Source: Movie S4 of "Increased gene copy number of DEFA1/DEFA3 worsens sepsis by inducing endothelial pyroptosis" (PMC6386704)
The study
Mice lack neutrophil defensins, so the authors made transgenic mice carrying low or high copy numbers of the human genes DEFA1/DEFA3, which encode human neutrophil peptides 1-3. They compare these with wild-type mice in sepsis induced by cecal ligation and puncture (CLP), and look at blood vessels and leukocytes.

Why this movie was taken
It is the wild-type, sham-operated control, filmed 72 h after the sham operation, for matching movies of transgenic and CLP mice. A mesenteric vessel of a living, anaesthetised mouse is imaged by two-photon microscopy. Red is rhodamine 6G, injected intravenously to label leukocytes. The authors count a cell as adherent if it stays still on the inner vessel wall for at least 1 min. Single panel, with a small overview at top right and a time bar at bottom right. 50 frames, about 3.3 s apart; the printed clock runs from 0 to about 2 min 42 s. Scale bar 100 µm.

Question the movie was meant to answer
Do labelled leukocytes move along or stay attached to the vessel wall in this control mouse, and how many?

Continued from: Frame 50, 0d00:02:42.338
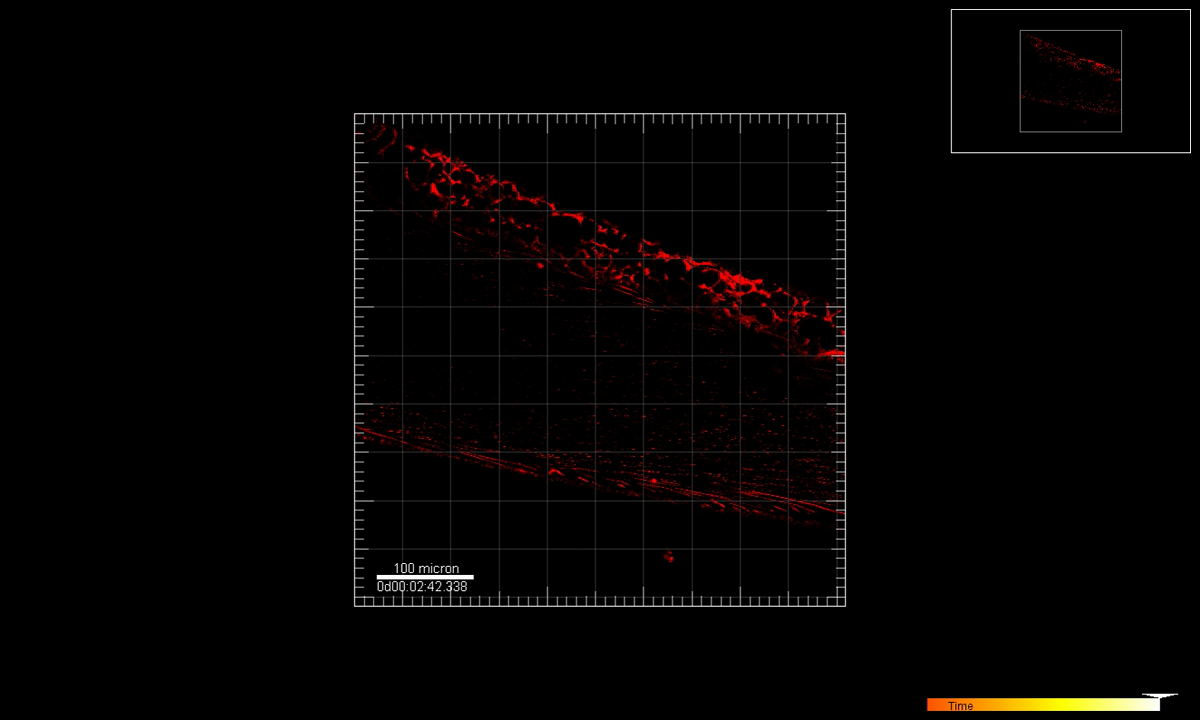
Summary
Blood flow carries leukocytes along a mesenteric vessel, probably a vein, where weak selectin bonds could slow them at the endothelium. Firm arrest would also require activated integrins. Rhodamine 6G shows the cells, but neither molecule.

Three compact cells on the wall opposite the fat at 0 s had left by the next image, 3.3 s later. Cells then kept appearing on both walls, sometimes in groups; a mass about 30 µm long on the fat-side wall at 36 s was also gone after one interval. Wall contact thinned near 1 min, rose at 1 min 13 s, and rose again around 2 min 6 s and 2 min 22 s. The cells stayed compact among streaked neighbours, so they were probably slower than the nearby blood, which fits rolling. Their speed could not be measured. At 2 min 42 s, a few newly arrived cells lay near the walls, with none retained from earlier.

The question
Labelled leukocytes pass along or briefly touch both walls, and I saw none stay for a minute: zero visible adherent cells in this field. The movie answers the adhesion part clearly for this vessel, except where stained fat could mask a cell. No compact body on the exposed walls kept one place beyond about three images, whereas the extravascular cell remains recognisable throughout, shifting only about 10 µm, so tissue drift cannot explain the turnover. The same test finds bodies held for a minute in the companion movie of a high-copy mouse after CLP.

It answers the movement part only partly. Typically about two compact bodies, and at most about seven, were near the walls per image. At 3.3 s sampling, matches between images were no more frequent in one direction than the other, so total, speed and flux are unreliable. In unstimulated mouse mesenteric veins, leukocytes rolled at about 60 µm/s (PMC3919751), which would carry a cell some 200 µm between images. Slow focus change could also hide some cells.

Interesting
First, leukocytes sometimes appear in groups, as at 33–36 s, 1 min 46 s and 2 min 22 s. Platelet bridges or L-selectin–PSGL-1 bonds between leukocytes could hold them together, or arrivals could coincide. Wild-type neutrophils elsewhere rolled mostly singly (PMC5437312). Grouping is clear; physical attachment is uncertain. Faster imaging with Ly6G and CD41 labels, with and without PSGL-1 blockade, would test this.

Second, cells on the fat-side endothelium favour a few places more than even spacing would give, but they are no likelier to be found there in the next image than in later ones. Repeat visits are therefore supported, while true pauses are not shown. Locally dense P-selectin, slower flow, or places where this uneven wall lies in focus could explain it. Mapping stays at video rate with labelled P-selectin, flow measurements and P-selectin blockade would help.

Third, small labelled bodies, probably platelets and other blood cells, look sparser in the fat-side half of the lumen throughout. Joining streams might remain poorly mixed, but a tilted vessel or light lost in fat could produce the same pattern. In the low-copy sham movie, such bodies are also dense along parts of the fat-lined wall, so fat alone may not explain it. The asymmetry is fairly clear; its cause is not. Depth stacks with a plasma dye and platelet label, plus imaging upstream, could distinguish these.

